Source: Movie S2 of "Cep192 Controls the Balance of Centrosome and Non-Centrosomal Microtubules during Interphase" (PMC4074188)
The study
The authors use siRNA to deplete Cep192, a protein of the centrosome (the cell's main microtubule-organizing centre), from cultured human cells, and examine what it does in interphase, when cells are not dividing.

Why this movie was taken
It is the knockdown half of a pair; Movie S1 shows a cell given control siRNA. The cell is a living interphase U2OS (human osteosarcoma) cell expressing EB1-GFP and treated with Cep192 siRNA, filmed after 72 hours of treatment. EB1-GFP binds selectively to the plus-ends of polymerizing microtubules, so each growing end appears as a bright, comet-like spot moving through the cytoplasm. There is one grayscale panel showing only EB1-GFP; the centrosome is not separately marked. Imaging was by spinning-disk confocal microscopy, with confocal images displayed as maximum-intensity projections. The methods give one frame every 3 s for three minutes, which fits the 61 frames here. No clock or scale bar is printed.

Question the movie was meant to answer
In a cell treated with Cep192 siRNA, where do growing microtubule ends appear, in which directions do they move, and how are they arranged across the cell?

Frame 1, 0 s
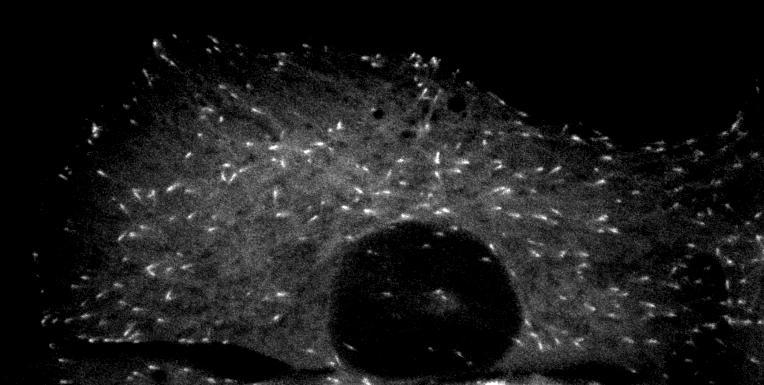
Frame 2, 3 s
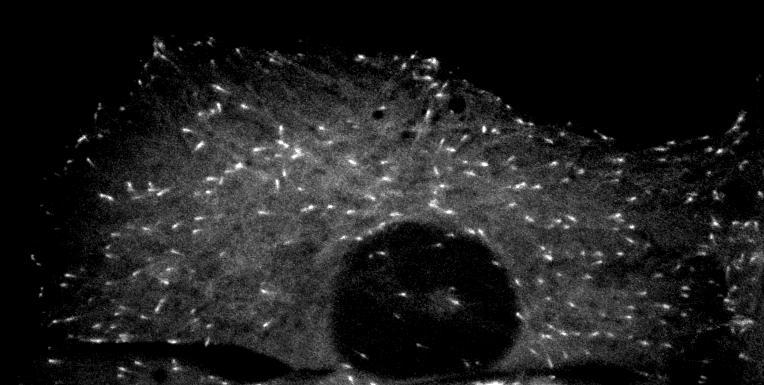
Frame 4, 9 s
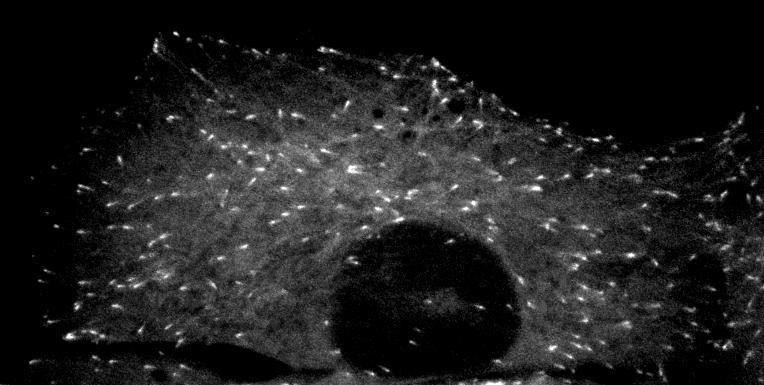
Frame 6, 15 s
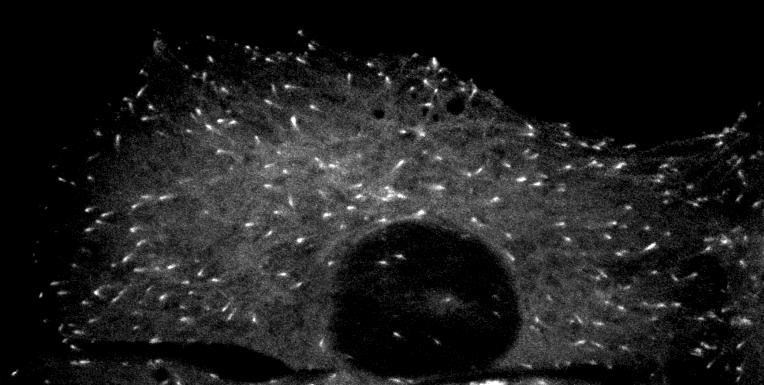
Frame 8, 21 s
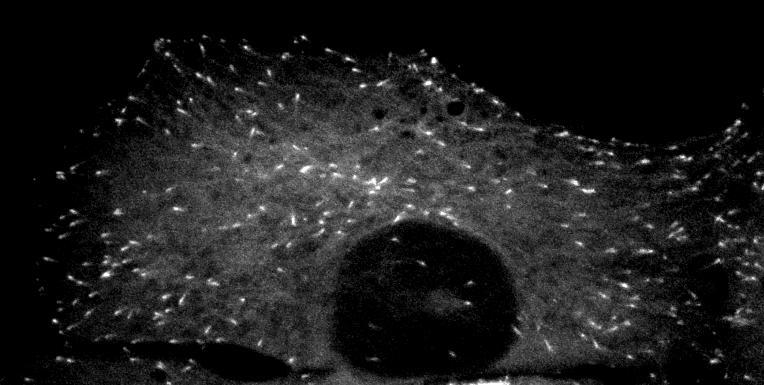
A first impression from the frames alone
The array keeps outward polarity at both ends of the cell without a persistent aster. Seen: growing ends move mostly outward in the lamella and the narrow arm. Toward the middle, armward and lamellaward growth overlap, and no spot keeps emitting diverging ends. Inference: polarity may be sorted or filtered along the cell's long axis, for example by guidance along existing bundles, by inward-growing ends stopping sooner, or by motor-driven sorting, so that a centrosome is not needed to make the periphery plus-end-out. The background predicts a possible loss of focus but does not explain how polarity is kept. The experiment's own question covers part of this, which lowers its novelty.

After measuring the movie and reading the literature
Microtubules still grow outward without a visible focus
In the one Cep192-depleted cell filmed, 563 of 577 tracked microtubule ends running along the cell's axis near its two ends grew outward, the same share as in the one control cell with an obvious centrosome, although no single strong source was found.

What cannot be tested here comes first: there is one depleted cell and one control, and EB1 marks only growing ends, so causes (rescue, Golgi nucleation, bundles, motors) are inferred.

Microtubules grow from their plus ends, and with a centrosome these normally point to the cell edge. The first reader saw this still holding at both ends of a Cep192-depleted cell without a persistent aster, and suggested sorting or filtering along the cell axis.

The observation is right for this cell. I tracked 845 growing ends, against 62-67 in shuffled frames. Near the two ends, 563 of 577 ends moving along the axis went outward; looser tracking gives 908 of 959 and stricter 373 of 376. Opposite directions overlap in the middle, and a tracker-free correlation agrees. Opposing ends at the far right belong at least partly to a touching neighbour.

No strong source was found. The best site has 11 diverging tracks, against 55 at the control centrosome. When I thinned the control source to the level the paper reports for depleted cells, 16 to 23 tracks still stood out; at 15% it was lost. So a weak residual aster remains possible, and the paper reports such asters. My earlier shuffle test was weak, since even the control centrosome barely passed it.

The interpretation holds in part. A strong focus was not needed here. But the control has nearly the same profile, 483 of 495 outward, with a similarly broad switch and disordered middle. Nothing at the periphery is special to the knockdown. Filtering by early stopping gets mixed evidence: short tracks show inward ends lasting slightly less, in the control too, while cleaner tracks show no difference, with only 24 inward. New tracks in the lamella already start outward, 100 to 2 at x 120-180, so filtering of inward growth is not the main story.

The simplest account is a broad central source, growth to the boundary, and regrowth of already outward-pointing microtubules. Uniform random nucleation predicts 11-12% inward ends at the margins, more than seen. Published fibroblast data place rescue near the margin.

The source paper reports the lost focus and appears to draw this same cell's tracks in Fig 3A, without direction analysis. The nearest known result is outward-diverging microtubules in BS-C-1 cytoplasts lacking a centrosome. What remains new is a direction count in one depleted cell: an expected case of known behaviour.

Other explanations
1. Inward ends stop sooner: about 15% as the main cause. Against my reading: with tracks of at least 4 frames outward ones last longer (5.62 against 5.03 frames, n 654 and 58, CI of difference 0.13-0.99), and with 3 frames 4.56 against 3.85 (CI 0.43-0.96). But the control shows the same (5.93 against 5.18), and false links weigh most on the small inward group. With tracks of at least 5 frames there is no difference (6.49 against 6.50, n 429 and 24, p 0.75), though 24 is few; births are already outward. It may contribute, but not specifically to knockdown.
2. Guidance along existing bundles: cannot tell; needs a lattice marker. It could maintain polarity and is compatible with the best explanation.
3. Motor-driven sorting: about 5% as the needed cause; untested, needs motor perturbation or lattice marks.
4. Weak or displaced residual centrosome: about 20-25% as a contributor. The paper finds arrays in 46.5% of knockdown cells and 5.4 ends per 30 s from observable asters. The thinning test misses a source at 15% of control, and the field is cropped below the nucleus.
5. Tracking, drift or neighbour artefact: under 3%; shuffle, drift and tracker-free checks pass; the neighbour matters beyond about x 700.

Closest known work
Nearest: PMC9782006 (opened by passages): BS-C-1 cytoplasts lacking a centrosome keep microtubules diverging from centre to periphery, described as shown earlier too; Vero cytoplasts become chaotic. Same: outward-diverging array without a centrosome. Differs: fixed, enucleated, other cells, no growing-end count.
PMC5898915 (opened by passages): centriole loss in endothelial cells removes the focus in EB3 tracks, growing-end density and growth parameters persist, Golgi nucleates. Differs: no outward fraction in the passages read.
PMC9307276 (opened by passages): RPE1 without centrioles; array reorganises around the Golgi, and is about 12% or 46% non-radial depending on compact material. Differs: filaments, not growing-end direction.
PMC4962100 (opened by passages): EB1 in fibroblasts, rescue and catastrophe rise toward the margin; supports the explanation.
Left as new: only the direction count along one Cep192-depleted U2OS cell and its likeness to one control. Self-organised polarity in cell fragments is recalled from memory; searches did not return it.

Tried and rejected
Inward growth in the arm beyond x 700: rejected, at least partly a neighbouring cell. Hidden strong emission site: not found; local-shuffle null judged too weak and replaced by thinning the control. Shorter inward lifetimes: seen with short tracks, equal in control, absent in cleaner tracks. Three-frame tracks too noisy (2612 real, 1583 shuffled). Width difference between knockdown and control: intervals overlap and pixel size is unknown.

